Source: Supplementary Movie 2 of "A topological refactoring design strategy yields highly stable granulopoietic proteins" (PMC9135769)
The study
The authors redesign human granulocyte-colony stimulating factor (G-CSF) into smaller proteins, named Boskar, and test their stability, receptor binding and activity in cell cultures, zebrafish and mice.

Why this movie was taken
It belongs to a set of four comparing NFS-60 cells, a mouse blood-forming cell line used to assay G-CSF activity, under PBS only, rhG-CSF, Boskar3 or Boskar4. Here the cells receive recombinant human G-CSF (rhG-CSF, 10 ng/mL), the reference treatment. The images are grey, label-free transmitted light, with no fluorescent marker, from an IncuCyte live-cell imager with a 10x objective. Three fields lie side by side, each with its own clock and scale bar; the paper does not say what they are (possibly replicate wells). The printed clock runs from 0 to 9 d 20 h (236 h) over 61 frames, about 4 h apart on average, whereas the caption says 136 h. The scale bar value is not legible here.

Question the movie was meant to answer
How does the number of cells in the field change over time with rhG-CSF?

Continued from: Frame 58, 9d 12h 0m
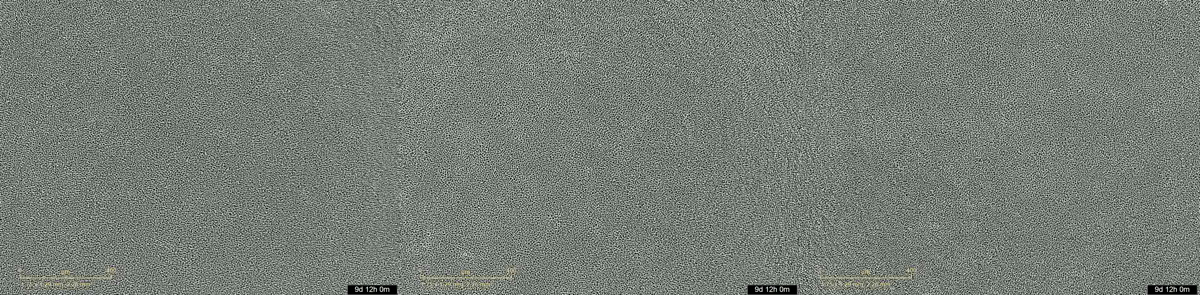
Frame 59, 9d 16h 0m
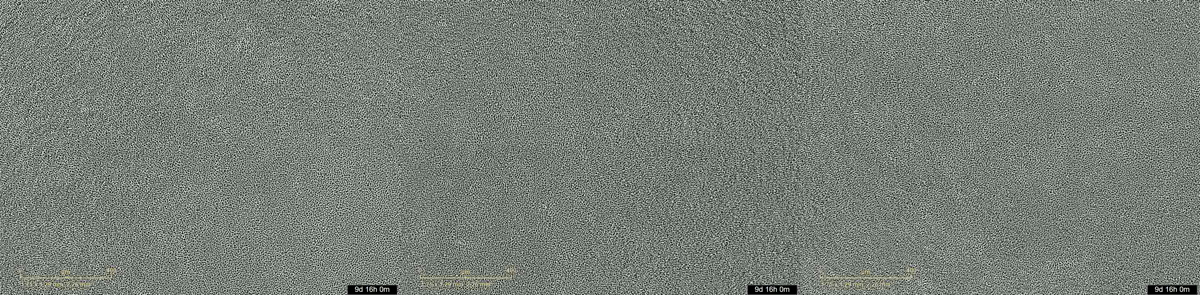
The rhG-CSF-treated layer stays saturated at 232 h, with no visible net gain or loss of cells over these 4 h. The cells still cover the floor in all three fields, and the fine maze-like pattern in the first field is rearranged and slightly crisper but no sparser, as loosely attached cells jostling under a small focus change would produce.

The slanted texture has returned to the outer and upper parts of the first field, reversing its shift toward the second field at 228 h, while several pale patches in the second field have softened. A reversal this quick again fits focus or lighting better than cells piling or settling.

No bare floor opens, so the population is not detaching or lysing en masse. Nutrients and G-CSF are probably depleted, but the step is shorter than a cell cycle and cannot show whether the cells have stopped dividing or replace hidden deaths.

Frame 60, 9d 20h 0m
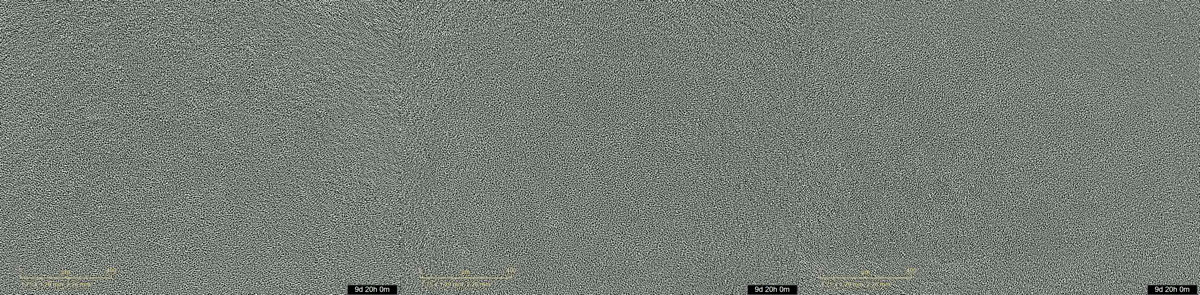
The rhG-CSF-treated layer ends the movie still saturated at 236 h, with no visible net gain or loss of cells over these last 4 h. The cells cover the floor in all three fields. Where the first and second fields meet, the maze-like pattern turns streaky, while the slanted texture in the outer part of the second field weakens. This texture has moved between field margins repeatedly, so focus or lighting explains it better than cells piling or aligning.

No bare floor opens, so the packed population has not detached or lysed en masse, although dead cells held in place could be hidden. Over the whole movie, the rhG-CSF-treated cells multiplied mainly in the first two to three days and nearly filled the floor by about 84 h. Expansion has since probably been limited by spent nutrients and G-CSF, but stacking or births balanced by deaths remain possible. The long plateau therefore measures a full floor, not continued cytokine activity.

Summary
NFS-60 cells depend on cytokine: from other work, rhG-CSF pairs receptor chains, activating JAK kinases and the STAT, MAPK and PI3K-Akt pathways that block apoptosis and drive division, and cells lacking the receptor do not respond (PMC7755208). The movie shows only the resulting balance of births and deaths. At 0 h the cells lay as round, non-spreading bodies, sparse in two fields and crowded in the third. Within 4 h they were redistributed evenly, with little change in total number, which then stayed flat until about 16 h. From 20 to 44 h numbers rose in all fields, about 1.6-fold per 12 h (doubling in roughly 18 h), and patches thickened and merged. By 56 h the cells nearly covered the floor; they packed into a maze-like layer, closed the gaps in the first two fields by about 84 h and the last bare sliver in the third by about 116 to 120 h. The layer then stayed full to 236 h, with local jostling but no mass detachment. Its pale patches, probably piled clumps, kept their places for days and slowly faded. Depleted nutrients and G-CSF probably slowed division, but stacking or births balanced by deaths could look the same.

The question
The movie answers partly. With rhG-CSF, cell number clearly rises from about 16 h until the floor is nearly full. The frames from 20 to 44 h show this best, because individual cells and open space remain visible; the 0 and 72 h frames show the overall change. In the first 4 h, redistribution confounds the count. After about 84 h, frames such as 144, 168 and 236 h show little more than a sustained full layer, so later growth, arrest or death cannot be counted. This movie alone cannot attribute the growth to rhG-CSF, but the PBS movie of the set supports it: without treatment the cells never expand; they lose contrast, shrink and leave more floor bare over the first three days. The caption's 136 h does not fit this movie's clock (236 h) but matches the PBS movie, which ends at 136 h. Both clocks advance by 4 h per frame, so the growth rate probably stands.

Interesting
1. The full layer persists for about five days without visible collapse. Cells may enter a surviving, non-dividing state, retain enough cytokine, or be dead but held in place; in the PBS movie, shrunken cells stay on the floor for days. The fine pattern changes more per step than that of the PBS remnants, which hints at some living, moving cells, but dense packing and focus could do the same. Persistence is clear; viability is unknown. Test with viability and caspase dyes, EdU labelling and G-CSF ELISA, then add fresh cytokine or medium separately.

2. Bare gaps keep their positions and fill from their edges, and clumps formed by about 44 h remain traceable as pale patches days later. Daughters probably stay near their mothers, with little migration, although weak adhesion or settling could contribute. Related assays used both free-floating and surface-immobilised NFS-60 cells (PMC7755208), and which applies here is unknown. I am moderately sure. Test by mixing differently labelled cells and tracking clones at short intervals, on coated and uncoated wells.

3. Cell number stays flat from 4 to about 16 h before steady growth; gaps in the third field then close at a constant proportional rate from 44 to 72 h, so no slowing shows before the floor fills. The lag may be recovery from washing or a switch from IL-3, or early births may be offset by deaths. I am fairly sure of the lag, unsure of its cause. Test with EdU and annexin at 4, 12 and 20 h, with and without prior IL-3 withdrawal.

